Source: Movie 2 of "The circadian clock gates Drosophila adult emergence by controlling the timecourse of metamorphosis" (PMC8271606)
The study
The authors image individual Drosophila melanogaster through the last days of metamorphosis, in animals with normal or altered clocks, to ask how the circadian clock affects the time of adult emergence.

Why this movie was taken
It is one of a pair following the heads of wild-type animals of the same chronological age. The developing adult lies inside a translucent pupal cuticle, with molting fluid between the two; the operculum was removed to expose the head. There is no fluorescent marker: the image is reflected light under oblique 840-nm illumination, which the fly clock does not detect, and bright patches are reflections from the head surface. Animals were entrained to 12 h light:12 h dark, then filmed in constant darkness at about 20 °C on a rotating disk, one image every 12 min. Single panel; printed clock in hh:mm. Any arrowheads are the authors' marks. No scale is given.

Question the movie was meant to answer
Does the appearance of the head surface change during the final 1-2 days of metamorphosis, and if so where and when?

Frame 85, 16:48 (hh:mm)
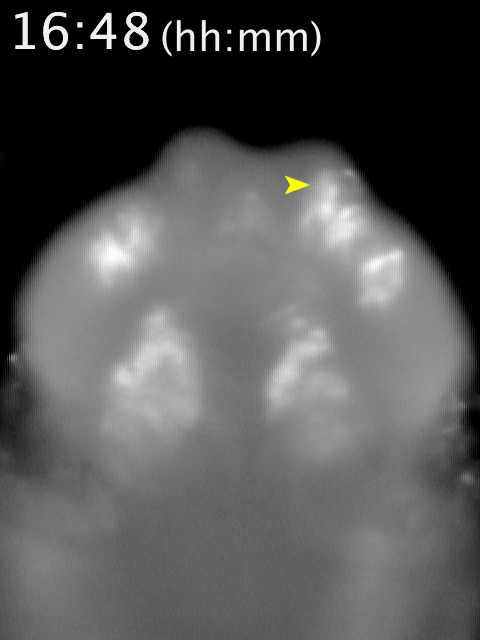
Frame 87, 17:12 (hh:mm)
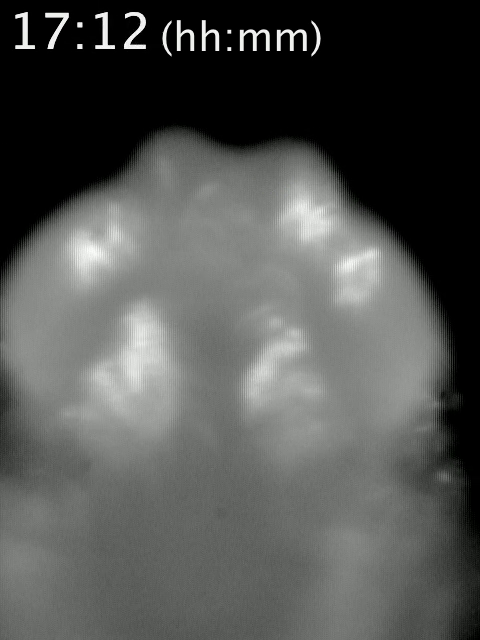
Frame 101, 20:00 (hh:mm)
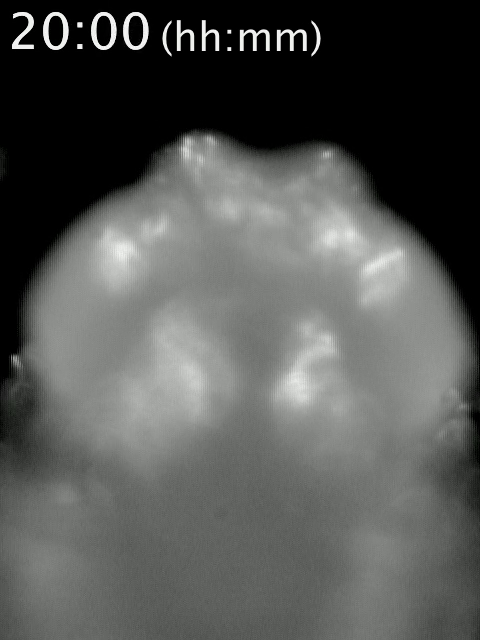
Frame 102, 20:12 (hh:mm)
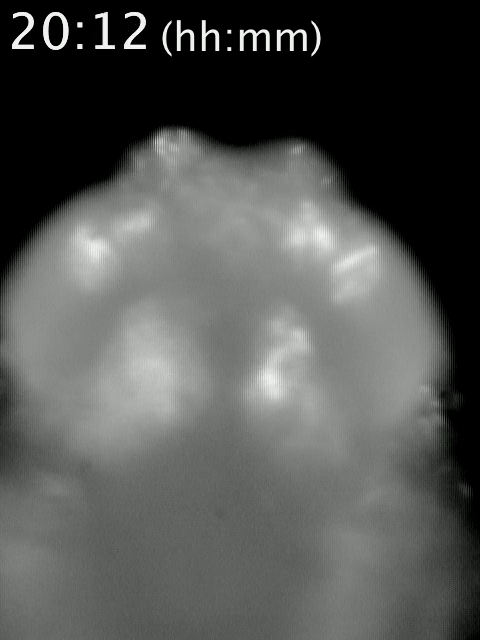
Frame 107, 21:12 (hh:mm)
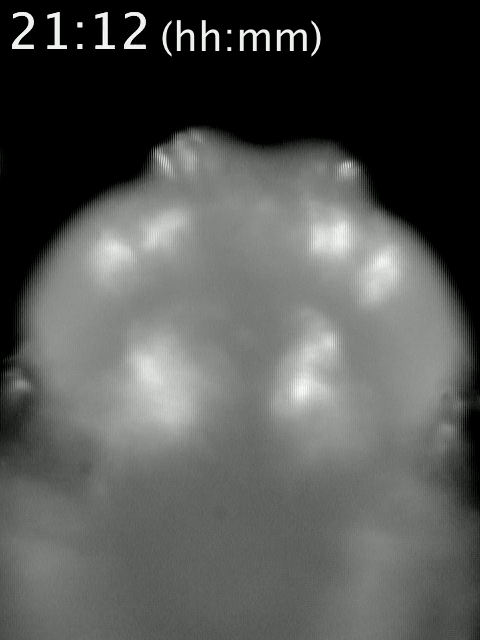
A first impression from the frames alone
Two isolated smoothing episodes, each largely reversed within one image, hours before emergence. The notes record that at 18:24 and again at 21:00 the bulge glints disappear, the front reflections broaden and intensify, and the rear pair changes, largely recovering 12 min later. At 21:00 the front also advances slightly. The pattern resembles a brief, small version of the lasting change at 28:48. These could be isolated inflation-like movements long before the emergence programme, perhaps motor rehearsal, or a movement that redistributes fluid. With one image per 12 min, many shorter pulses could be missed, and a nod or tilt is not excluded.

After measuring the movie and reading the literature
Fly head reflections briefly change before emergence
In both filmed flies, two single pictures taken about 8-10 hours before emergence show the head's reflections briefly changed; in one fly the head itself clearly pulled back, but in the fly of this finding no movement of the head relative to nearby debris could be measured.

What fails comes first. The reader saw the head front advance at 21:00 and proposed small inflations. Tested against debris at the head margin, the front does not move: -0.7 px at frame 106 and +1.0 px at 93, both within about 1 SD. The 5 px advance is shared by the debris. None of the four outlier frames in this movie shows head displacement.

What stands is the change in reflections. As a fly nears emergence the molting fluid is resorbed and the pupal skin clings to the head, breaking up its reflections (the paper's account). Of 142 frames before emergence, 93 and 106 differ most from neighbours that resemble each other (8.1 and 6.8 SD). Glints on the antennal bulges vanish and very bright pixels about double, then mostly revert. Not all measures agree: front-left brightness does not rise at 93, texture changes are 2.8 and 4.3 SD, a second outlier score ranks 126 above both, and 93 is followed by a partly new pattern. Frames 126 and 90 are weaker cases.

Picture shift alone does not explain it: equally large vertical shifts at frames 77, 79 and 81 leave the pattern unchanged, and sideways shifts up to 26 px are routine. A small tilt, or fluid moving without the fly, remains possible.

The sister animal gives the only clear movement. In Movie 1 the two strongest outliers of 109 frames, 67 and 69, are head retractions of 7.0 and 5.2 px relative to a fixed outside object (7.2 and 5.3 SD), with recovery between; the head also narrows by 7-8 px. This is retraction, not inflation, and only frame 69 loses antennal texture. So animal movement is well supported there (about 90%) and only a fair inference here (about 55%).

Strong events lie 10.4 and 7.8 h before emergence here, 9.0 and 8.6 h in Movie 1, after roughening begins. Two animals cannot establish a stage, and thicker fluid could hide earlier movements. Muscle, pressure, fluid flow and hormonal causes are untested; rehearsal has no support.

The paper plots frame-scale fluctuations (Fig. 2A, Fig. S3) and links their onset to roughening, without a movement reading in the passages read. Figs 1, 2, 4, S2 and S3 were viewed. The nearest opened work, PMC7225733, reports ptilinum inflation around eclosion. What is left as new is one wild-type animal retracting its head about 9 h early, and reflection changes in another: a modest new case of a known kind. Stored ten-image bursts and neighbouring flies could settle it.

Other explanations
Passive fluid or air redistribution without muscle action (about 25% for main frames 93 and 106; under 8% for Movie 1): fits a changed reflection without displacement and the lasting new glints after 93; Movie 1 frame 91 shows a lasting smoothing step (texture 11.5 -> 7.9). It does not easily explain two head retractions with recovery in Movie 1.
Disk tilt, jolt or whole-animal shift changing the oblique reflections (about 17% for main; about 2% for Movie 1): for it, debris shifts forward 3.0 and 4.7 px with the head at 93 and 106. Against: equal shifts at 77, 79, 81 do nothing, sideways shifts up to 26 px are routine, and texture outliers remain after regressing out stopping position. A small tilt without translation is not excluded; neighbouring animals on the disk are not available.
Wrong, repeated or focus-shifted frame (about 3%): same outline and debris; thorax brightness changes only 1-2% (though -3.1 and -3.9 SD); outlines look equally sharp. The paper picks the most centred of 10 images per pass, which could select a different instant only.
Emergence-like inflation: not supported (no displacement relative to debris in main; opposite sign in Movie 1).

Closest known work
Nearest opened: PMC7225733: Drosophila ptilinum expansion by rhythmic thoracic contraction before eclosion; Eh-null animals rescued by ectopic EH repeatedly inflate the ptilinum, often seemingly before molting-fluid resorption. Same: head movement of a pharate adult, related to molting fluid. Differs: around eclosion, in mutants, inflation. Left as new: reversible head retraction 8.6-9.0 h before emergence in 1 wild-type animal, plus reflection changes in a second.
PMC8271606 (source, opened): plots fluctuations of the same signal, no movement reading.
PMC8331185 (opened): random muscle activity and body-wall twitches about 3 h before pupal ecdysis; same idea, different molt and readout.
PMC4940448 (opened): near-infrared imaging of tsetse pharate adults; only first-day movement in the passages searched.
PMC5319339 (opened): blow fly X-ray video; movement at pupation, not before adult emergence.
PMC12393706 (opened): eclosion hormone receptor; nothing on early head movement in passages searched.
Kimura and Truman 1990, Miyan 1989 and Baker 1999 are cited in opened papers but were not opened; they may describe it.

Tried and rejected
Rejected: front advance at 21:00 as head movement (moves with debris); 'inflation-like' and 'motor rehearsal'; rate rising toward emergence. Whole-silhouette alignment was swamped by sideways jitter and ranked neither frame; fixed-alignment impulse score was dominated by early jitter; patch tracking crashed once and was rewritten. Thorax tracking is unreliable (correlation about 0.6-0.8; at 93 it gives +2 to +3 px, opposite to the debris, and left and right disagree at 106), so it is not relied on. Movie 1 frame 91 is a lasting step and not counted. Could not be run: burst images, neighbouring animals, faster imaging, muscle imaging, more animals. Literature search matches titles and abstracts only.

